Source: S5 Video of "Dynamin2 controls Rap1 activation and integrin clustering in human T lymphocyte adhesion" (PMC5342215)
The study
The authors block the large GTPase dynamin2 in human T cells, with chemical inhibitors or by RNA interference, and test adhesion, migration and integrin regulation.

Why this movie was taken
It is part of the migration experiments. Cell movement on flat, ligand-coated surfaces depends strongly on adhesion, so the authors also used a three-dimensional collagen I gel (1.6 mg/ml), a setting suited to studying integrin-independent migration. The cells are primary resting CD4+ T cells from human blood. Three panels, left to right: DMSO (solvent control) unstimulated; DMSO with CXCL12; dynasore (inhibitor of dynamin2 GTPase activity, 80 µM) with CXCL12. CXCL12 is a chemokine, added uniformly at 1 µg/ml, so there is no intended gradient. Phase contrast, 20x objective, 37°C; no fluorescent marker. Cells lie at different depths in the gel, so some are out of focus. One image every 20 s for about 30 min; the printed clock runs from 00:00 to 29:00 min in the first and last usable frames. Scale bar 50 µm.

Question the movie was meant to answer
How do the T cells in each of the three conditions behave in the gel over time, and do the conditions differ in cell movement?

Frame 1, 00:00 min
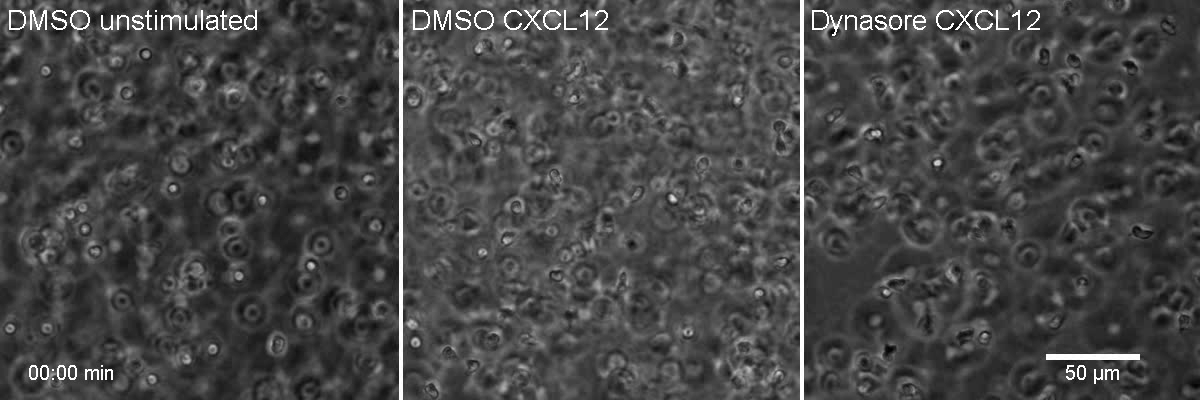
Resting human CD4+ T cells sit at different depths in a collagen I mesh, where a lymphocyte can, as known from other work, crawl without integrin grip. CXCL12 binds the receptor CXCR4, and Gi and Rac signalling then polarises the cell: actin polymerises at a leading edge, while myosin II contracts the rear uropod and squeezes the stiff nucleus through the pores. Because CXCL12 is uniform here, it should raise random motility (chemokinesis) rather than set a direction. Dynamin2 pinches off endocytic vesicles and also acts on cortical actin. The experiment therefore asks whether blocking its GTPase activity impairs movement even where adhesion matters little; dynasore also has off-target effects on actin and cholesterol.

At time zero, most unstimulated cells in focus are small and round, as expected of quiescent lymphocytes. With CXCL12, round cells mix with some elongated or irregular ones, so part of the population has probably begun to polarise. The dynasore-treated cells are not uniformly rounded either: several are elongated or angular, so the drug has not abolished shape asymmetry. Whether those shapes reflect productive polarity, arrested protrusion or drug stress cannot be told yet. The broad rings are cells out of focus, not spread cells. Motility itself can only be judged from later frames.

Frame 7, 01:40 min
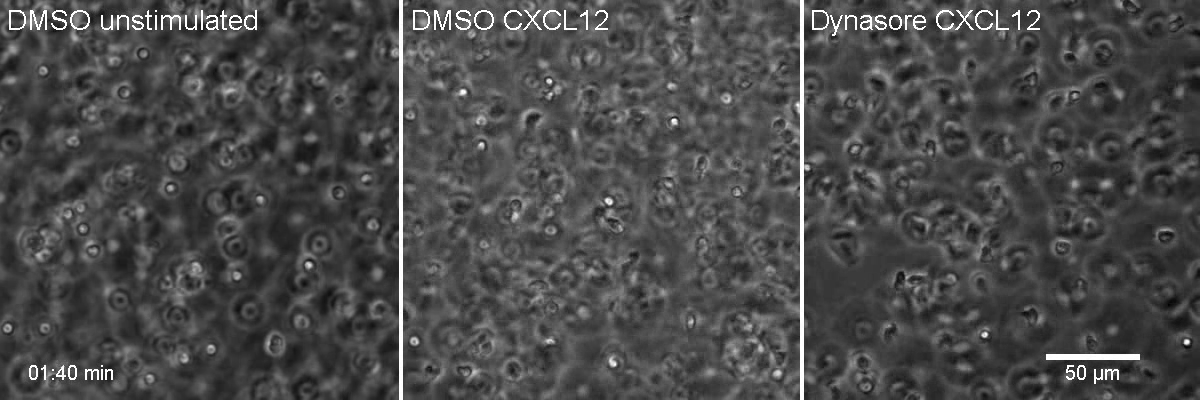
CXCL12 has made many T cells migratory, and dynasore has not stopped this. In the unstimulated gel almost every cell keeps its place and round shape, apart from a slight shared drift, so a resting lymphocyte does not explore collagen much by itself and the mesh is not carrying cells along.

In DMSO with CXCL12, cells change outline within 20 s and many shift or move in and out of focus, while a few round neighbours stay put. That mixture argues for crawling through depth rather than a focus change alone, and for an uneven response, perhaps reflecting differences in CXCR4 level or local pore size.

The dynasore-treated cells also reshape, turn and change position, with no obvious common direction, as expected of chemokinesis. Their elongated shapes are therefore not simply frozen protrusions. Cortical actin and myosin probably still cycle with dynamin2 activity inhibited, but 100 s is too short to compare speed or persistence with the control.

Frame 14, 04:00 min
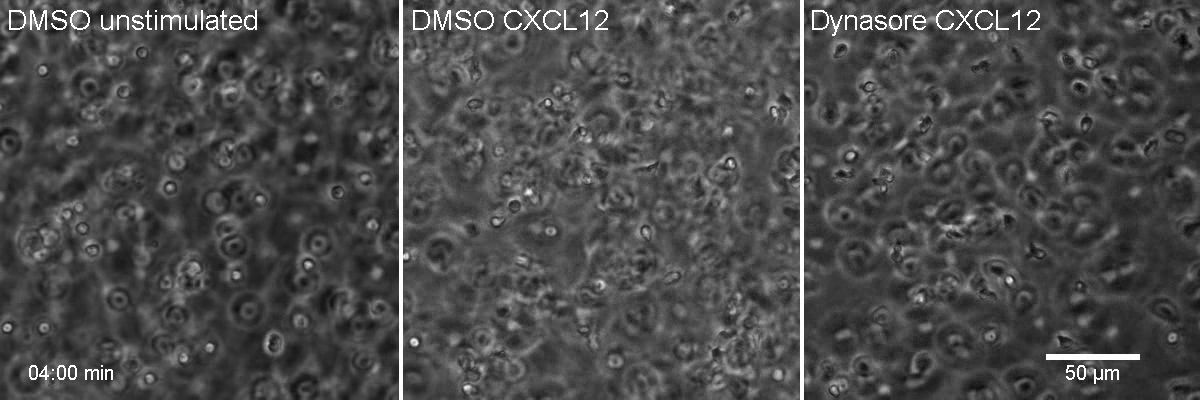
The CXCL12-treated T cells keep crawling, now for over two minutes, so the response is sustained rather than a brief shape change. In the solvent control one round cell stays fixed through the whole interval while its neighbours rearrange, which rules out gel drift as the cause. A nearby cell, probably the same one throughout, shortens from a pointed shape, lengthens again and advances about 10 µm, roughly 5 µm/min, within the range known for T cells in collagen. Such cycles fit actin pushing the front into a pore and myosin II then pulling the nucleus and rear through. Other cells fade in and out of focus, so some travel is probably in depth.

Dynasore-treated cells also change position and outline, and many remain elongated or angular. Dynamin2's GTPase activity therefore seems dispensable for basic movement here, if the drug inhibits it fully, although a modest loss of speed could be missed by eye. Unstimulated cells still hold their places, showing that the motility depends on CXCL12.

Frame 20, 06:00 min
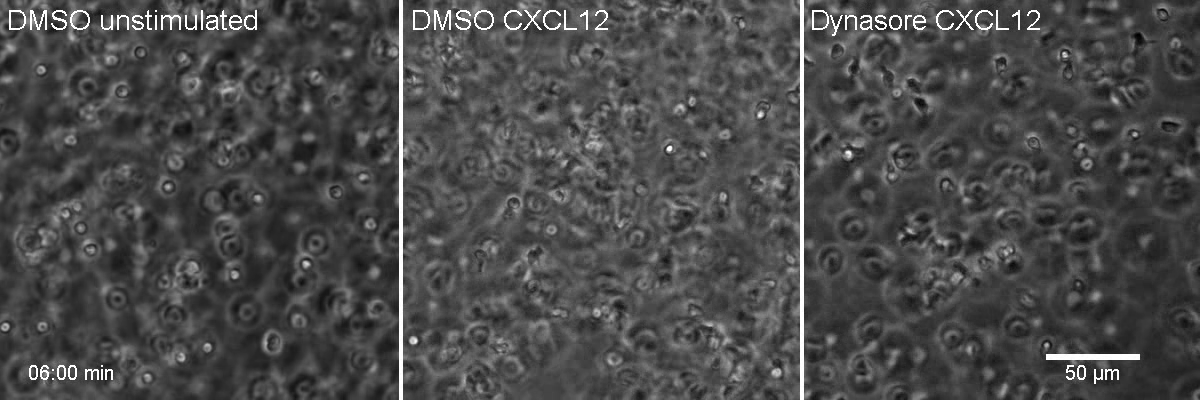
CXCL12-stimulated T cells keep crawling in repeated shape cycles, and neighbours take different routes, as chemokinesis predicts. In the solvent control, one cell starts elongated, shortens, becomes angular, stretches again, then rounds into a compact, bright body, advancing about 13 µm, or roughly 6 µm/min. Its progress nearly stops in the last 20 s as it rounds, perhaps because the nucleus meets a tight pore or because polarity is being reset before a turn. A second cell travels a similar distance on a diverging path and shrinks to a small bright spot, by rounding up or leaving the focal plane. At least one round cell nearby stays put, so responsiveness remains uneven.

Dynasore-treated cells also relocate, and several are dark and elongated, while some in a central group stay close together. Movement thus persists under the drug, but this crowd hides whether those cells are slower or simply obstructed. Unstimulated cells remain in place.

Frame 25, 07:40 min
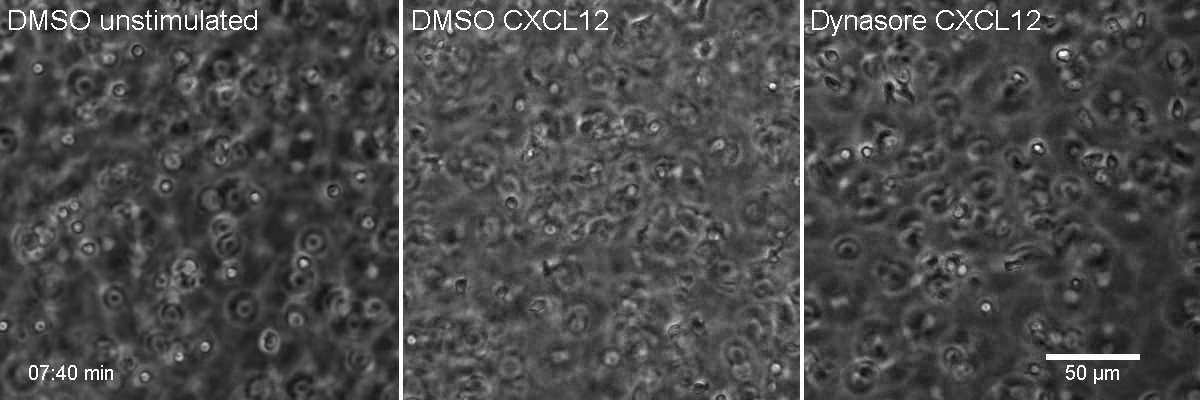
CXCL12-stimulated T cells combine steady crawling with stop-and-turn behaviour, the pattern expected of chemokinesis. In the solvent control, one cell alternates between stretched and compact forms yet advances about 12 µm in 100 s, roughly 7 µm/min. Another moves briefly, rounds into a bright body and almost stalls for about 40 s, then elongates and leaves in a different direction. Its rounding supports a polarity reset before a turn: the old actin front probably collapses and a new one forms elsewhere. A dark cell probably squeezes past a round, stationary neighbour. If both lie at the same depth, the gel there has passable gaps, but a single focal plane cannot show that. The still cell may be unresponsive, trapped in its own pocket, or simply not yet polarised.

With dynasore, the crowded central group loosens as cells separate or leave focus, so crowding was not a lasting trap. Other treated cells reshape and relocate, though one bright cell near the top stays put. Motility therefore persists, but its speed is still uncompared. Unstimulated cells remain in place.

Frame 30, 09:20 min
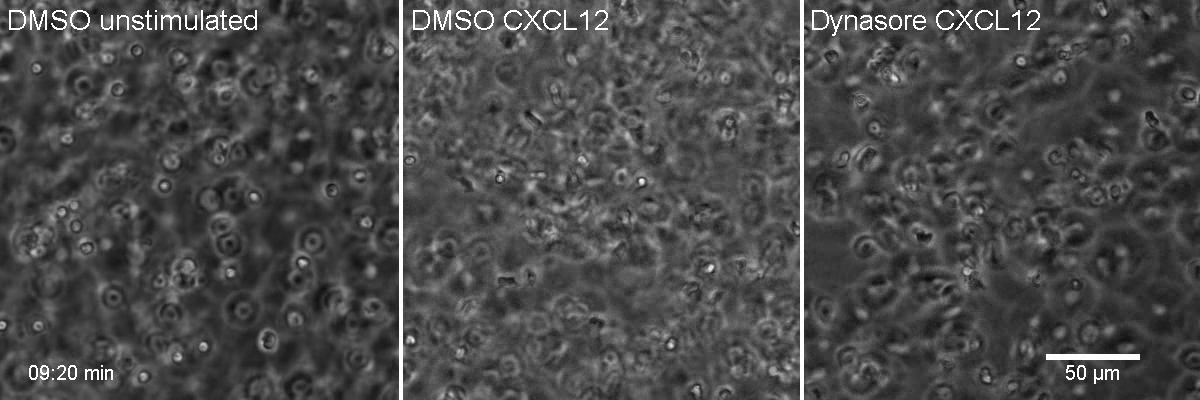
CXCL12 now mobilises a control cell that had looked unresponsive. A round cell had drifted no more than about 3 µm for over three minutes while neighbours passed close by. It stays put for about 40 s more as it becomes pear-shaped, then elongates and covers roughly 11 µm in the last minute, ending as a small, bright, round body. A non-mover can therefore be a late or intermittent responder, probably one that lacked a stable front rather than the means to move. Another control cell goes from dark and angular to stretched, then to a two-lobed bright body, and rounds up after about 13 µm in 100 s. The two lobes may mark a nucleus pinched in a collagen pore with myosin II squeezing behind it.

Both stimulated gels have become livelier. The control pattern kept about 0.60 of its correlation over 20 s in the first three minutes but about 0.47 between minutes 6 and 9; the treated one went from 0.69 to 0.61. Recruitment of cells by CXCL12 probably takes minutes, although warming of the gel could add to it.

With dynasore, many cells change site or outline, while others stay where they were. The bright cell near the top holds for about another minute, then loses its compact form, so its arrest was probably temporary. Unstimulated cells keep their relative places within a shared drift of about 5 µm since the start.

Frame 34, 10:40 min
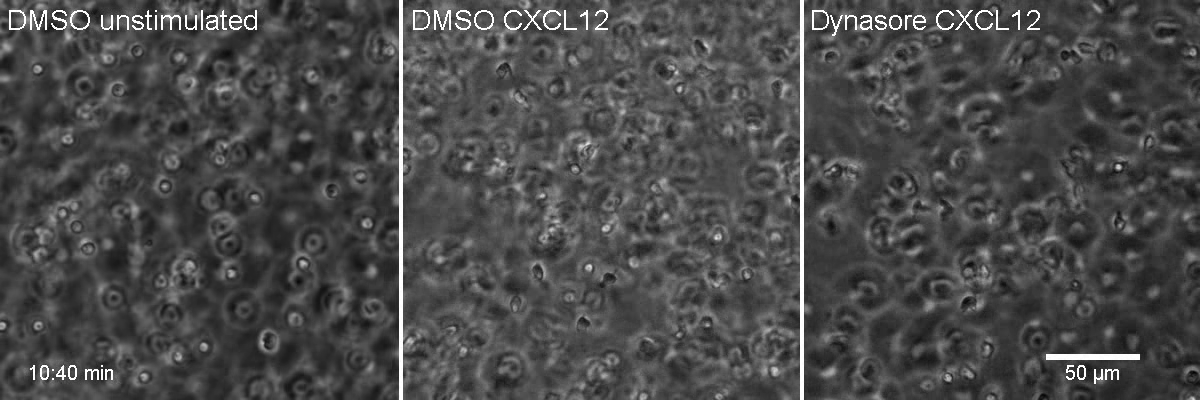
CXCL12-stimulated T cells now show longer persistent runs, with polarity surviving large changes of shape. In the solvent control, one cell goes from a rod to a compact, angular body, then to a two-lobed and finally a stretched form. It keeps roughly one heading and covers about 13 µm in 80 s, near 9 to 10 µm/min. The lobed stage brings no pause, so if it marks a nucleus squeezed in a pore, rear contraction is probably enough to push it through.

Another elongated cell, probably the same one throughout, goes about 17 µm in a different direction and passes a round neighbour that barely moves. A third covers most of its 11 µm in the first 40 s, then slows and fades, perhaps by turning into depth.

With dynasore, a row of cells breaks up and elongated or angular cells occupy new sites, while a bright central cell and its neighbours hold their place. Motility thus continues with the drug, but cell identities are too uncertain for a fair speed comparison. Unstimulated cells remain in place.

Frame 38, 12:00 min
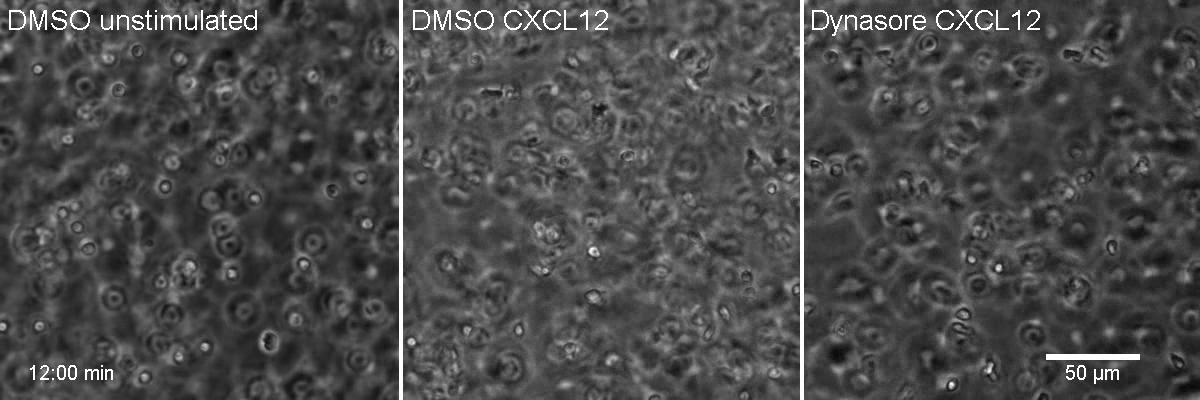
CXCL12-stimulated T cells now separate shape change from travel: some convert protrusion into displacement and others do not. In the solvent control, two neighbours run steadily for the whole 80 s, covering about 14 µm each (10 to 11 µm/min), while another probably advances 9 µm the opposite way and ends as a bright, round body. Opposed headings argue against flow and fit chemokinesis. A fourth cell goes from elongated to round to fan-shaped yet shifts only about 3 µm, so its protrusions probably fail to enter a pore or lack a coordinated rear contraction.

A dark cell stretches, becomes three-pointed, as if several actin fronts compete, then curves against a round, nearly stationary neighbour. Their outlines then merge into one compact body, so overlap in depth cannot be told from contact.

With dynasore, cells still reshape and regroup, and the bright central cell loses its compact form, but individual tracks remain uncertain. Unstimulated cells remain in place.

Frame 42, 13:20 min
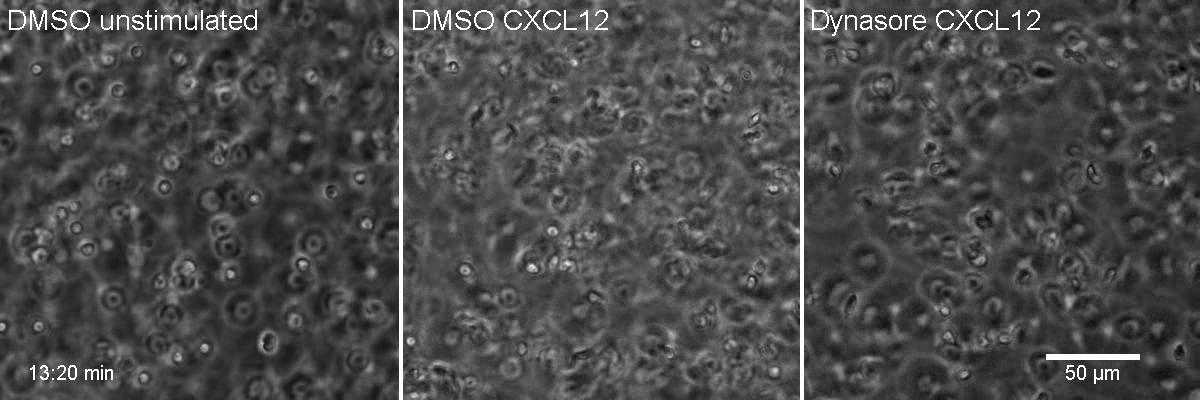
CXCL12-stimulated T cells can slip off neighbours as well as run freely. In the solvent control, the body that looked merged at the last frame resolves into two cells within 20 s. The dark one goes from angular to pear-shaped, slows as it narrows, then probably advances about 10 µm in the last 20 s to join brighter cells, while its round neighbour shifts by only 1 to 2 µm. The contact, or overlap in depth, was thus transient, with no sign of lasting adhesion or towing.

Another cell, probably the same throughout, rounds up from an elongated form yet still covers about 17 µm in 80 s (near 13 µm/min), so rounding does not always mean a stop. A bright cell that moved first stays within about 4 µm for the last minute, perhaps with its polarity collapsed.

With dynasore, cells again occupy new sites with elongated or angular outlines, so motility persists, though tracks remain too uncertain for speeds. Unstimulated cells stay put.

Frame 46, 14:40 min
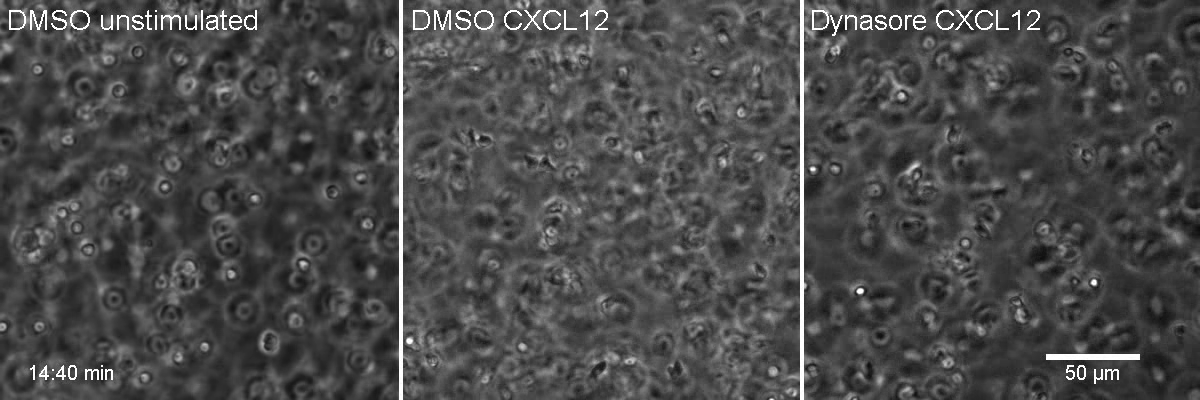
CXCL12-stimulated T cells keep moving, but the same gel still holds cells that do not respond. In the solvent control, one cell turns without a clear stop. It goes from round to irregular while drifting about 8 µm in 40 s, then, if its identity holds, heads off at a sharp angle, covering about 10 µm in 20 s before slowing. The actin front was probably rebuilt on another side of the cell, so a turn does not always need the rounded pause seen earlier.

A second cell advances steadily, about 11 µm in 80 s (8 µm/min), and ends stretched. A bright cluster disperses around a round cell that stays within about 1 µm while others reach it, so being passed or touched by migrating cells does not start or tow it.

With dynasore, cells again occupy new sites, and rounding up is caught as it happens. One dark, irregular cell becomes oval and then a compact, bright sphere within 40 s, shifting only about 3 µm, and keeps that form for another 20 s. A second bright body brightens from a faint, round one while shifting about 6 µm. The first is therefore a pausing cell whose front has probably collapsed, as in pausing control cells; the second may partly be coming into focus. Unstimulated cells stay put.

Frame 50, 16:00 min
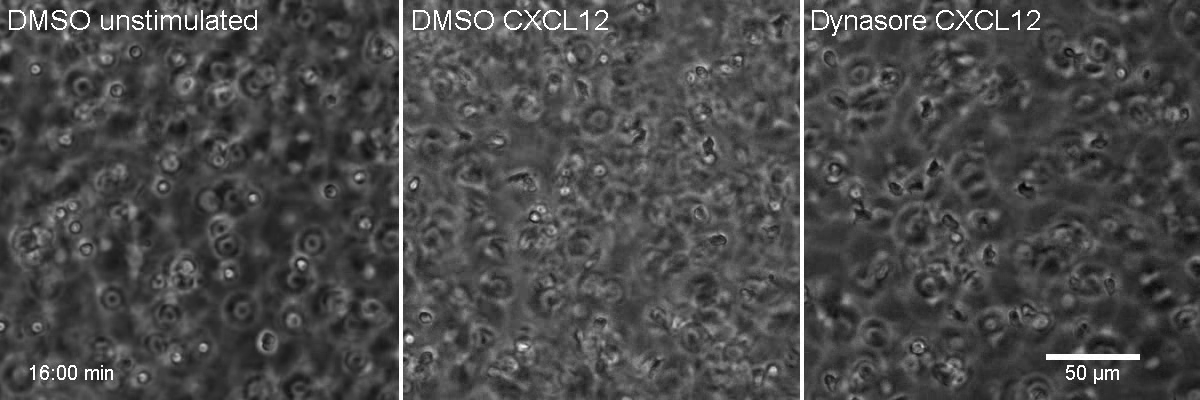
Dynasore-treated T cells recover from rounding and crawl away. The two compact, bright bodies lose their brightness within 20 s, but neither vanishes. One becomes two-lobed, then fan-shaped, then elongated, ending about 8 µm from where it was. The other, probably the same cell throughout, fades, looks like a small ring and ends elongated about 15 µm away. Treated cells can therefore run the full cycle of rounding, rebuilding a front and leaving, so the pause was not arrest. Several dark, pointed cells also occupy new central positions, so polarised shapes and relocation persist under the drug. Speeds remain uncompared.

In the solvent control, a dark cell goes from angular to compact to stretched, yet holds roughly one heading for about 13 µm in 80 s (10 µm/min). A bright cell barely moves for 40 s, then advances about 7 µm and ends as a dark body with a bright lobe behind, possibly a uropod. Its restart fits recovery of front-rear polarity, although release from a tight pore is also possible. The bright cluster opens up, leaving a round cell where it was, and another round, bright cell shifts by less than about 1 µm. Neither is carried along by its moving neighbours. Unstimulated cells stay put.

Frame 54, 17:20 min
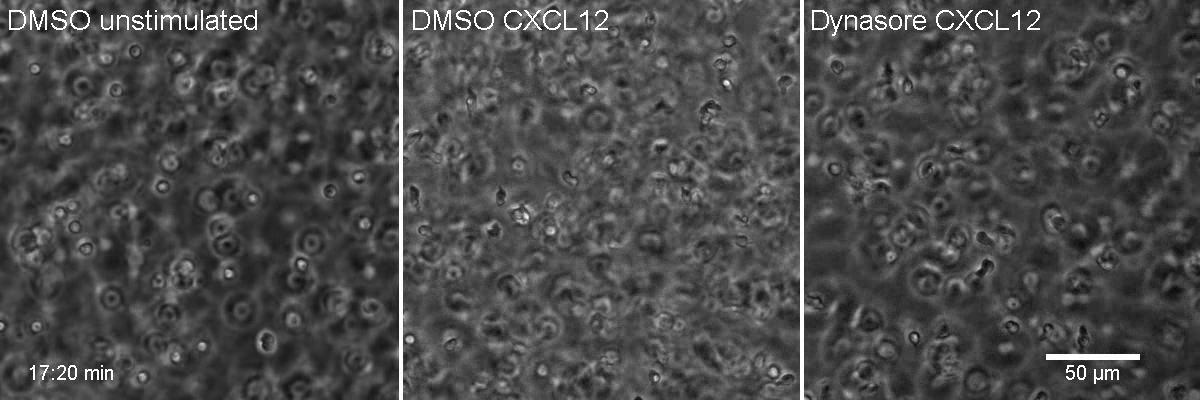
CXCL12 can still drive a persistent run under dynasore. One treated cell, probably the same throughout, starts dark and compact, stretches along its path and keeps nearly one heading for about 23 µm in 80 s (17 µm/min), slowing only as it becomes a bright, two-lobed body. A second treated cell changes from angular to fan-shaped to elongated, yet covers only about 8 µm. Actin protrusion and rear contraction can therefore stay coordinated under the drug, although two tracks cannot exclude a lower average speed.

In the solvent control, a bright, compact cell creeps about 4 µm in 40 s, then elongates and turns, adding about 7 µm and ending bent. Its acceleration fits rebuilding of the actin front before a turn. A round neighbour holds within about 1 µm. A dark cell nearby meets another, and they end as one bright outline, either contact or overlap in depth. Unstimulated cells stay put.

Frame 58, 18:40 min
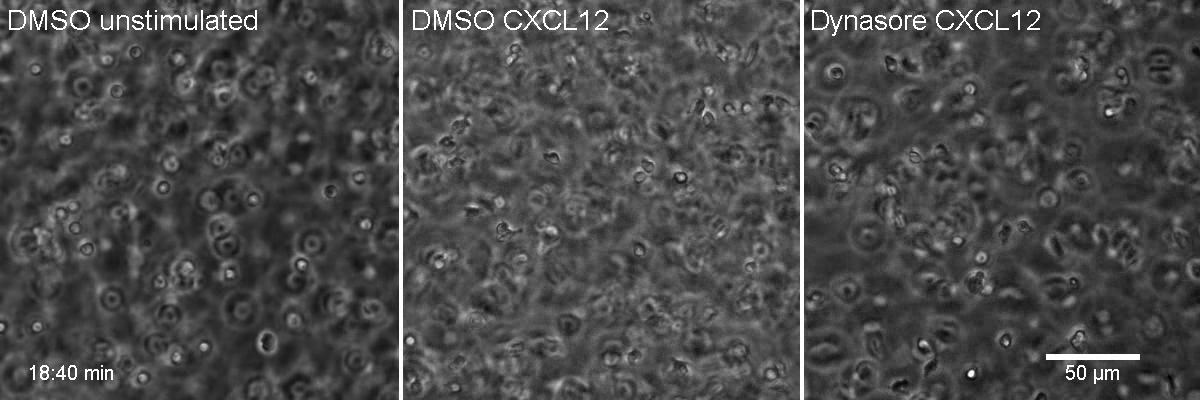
CXCL12-stimulated control cells can run as fast as the treated cell followed earlier, so that 17 µm/min run under dynasore was not exceptional. In the solvent control, one cell comes into focus as a faint, irregular body, lengthens, then compacts with a bright lobe, covering about 17 µm in its last 60 s. Another turns while it moves, changing from dark to round to stretched over about 16 µm.

A third cell, probably the same throughout, uncouples protrusion from travel. It stretches into a spindle with a long, thin process, then rounds up about 4 µm away. The process may be a failed protrusion or a tethered rear; its loss fits actin disassembly or myosin-driven retraction.

With dynasore, several dark, elongated cells now lie side by side at new sites, while a bright cell near the top stays within about 5 µm. Movers and pausers thus coexist in both stimulated gels, though average speeds remain uncompared. Unstimulated cells stay put.

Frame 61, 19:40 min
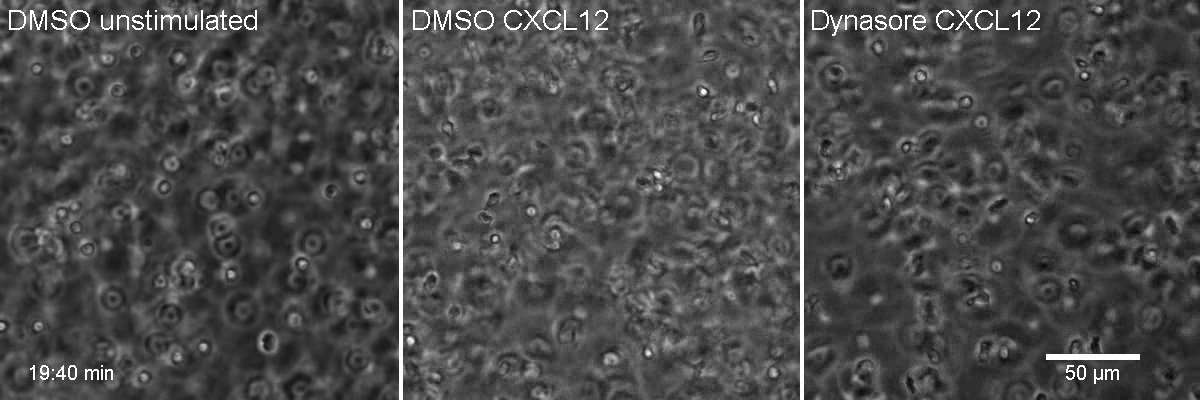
Dynasore-treated T cells can still remodel their shape and change direction, but remodelling does not always carry them forward. One treated cell, probably the same throughout, goes from a pale oval to a dark, pointed fan, swings its long axis through roughly a right angle, and ends compact and bright. It covers about 7 µm in 60 s, slowing after the first 20 s, which fits an actin front being rebuilt on a new side. A second treated cell keeps changing outline yet stays within about 2 µm, so its protrusions probably find no passable pore or lack coordinated rear contraction. Control cells did the same, so this is not specific to the drug.

Three closely placed treated cells seem to merge into one long body, which then gives way to two narrow ones, through brief contact or overlap in depth. The side-by-side group noted earlier also breaks up.

In the solvent control, a small dark cell probably advances 7 to 8 µm in 40 s, then is lost from view. Unstimulated cells stay put.

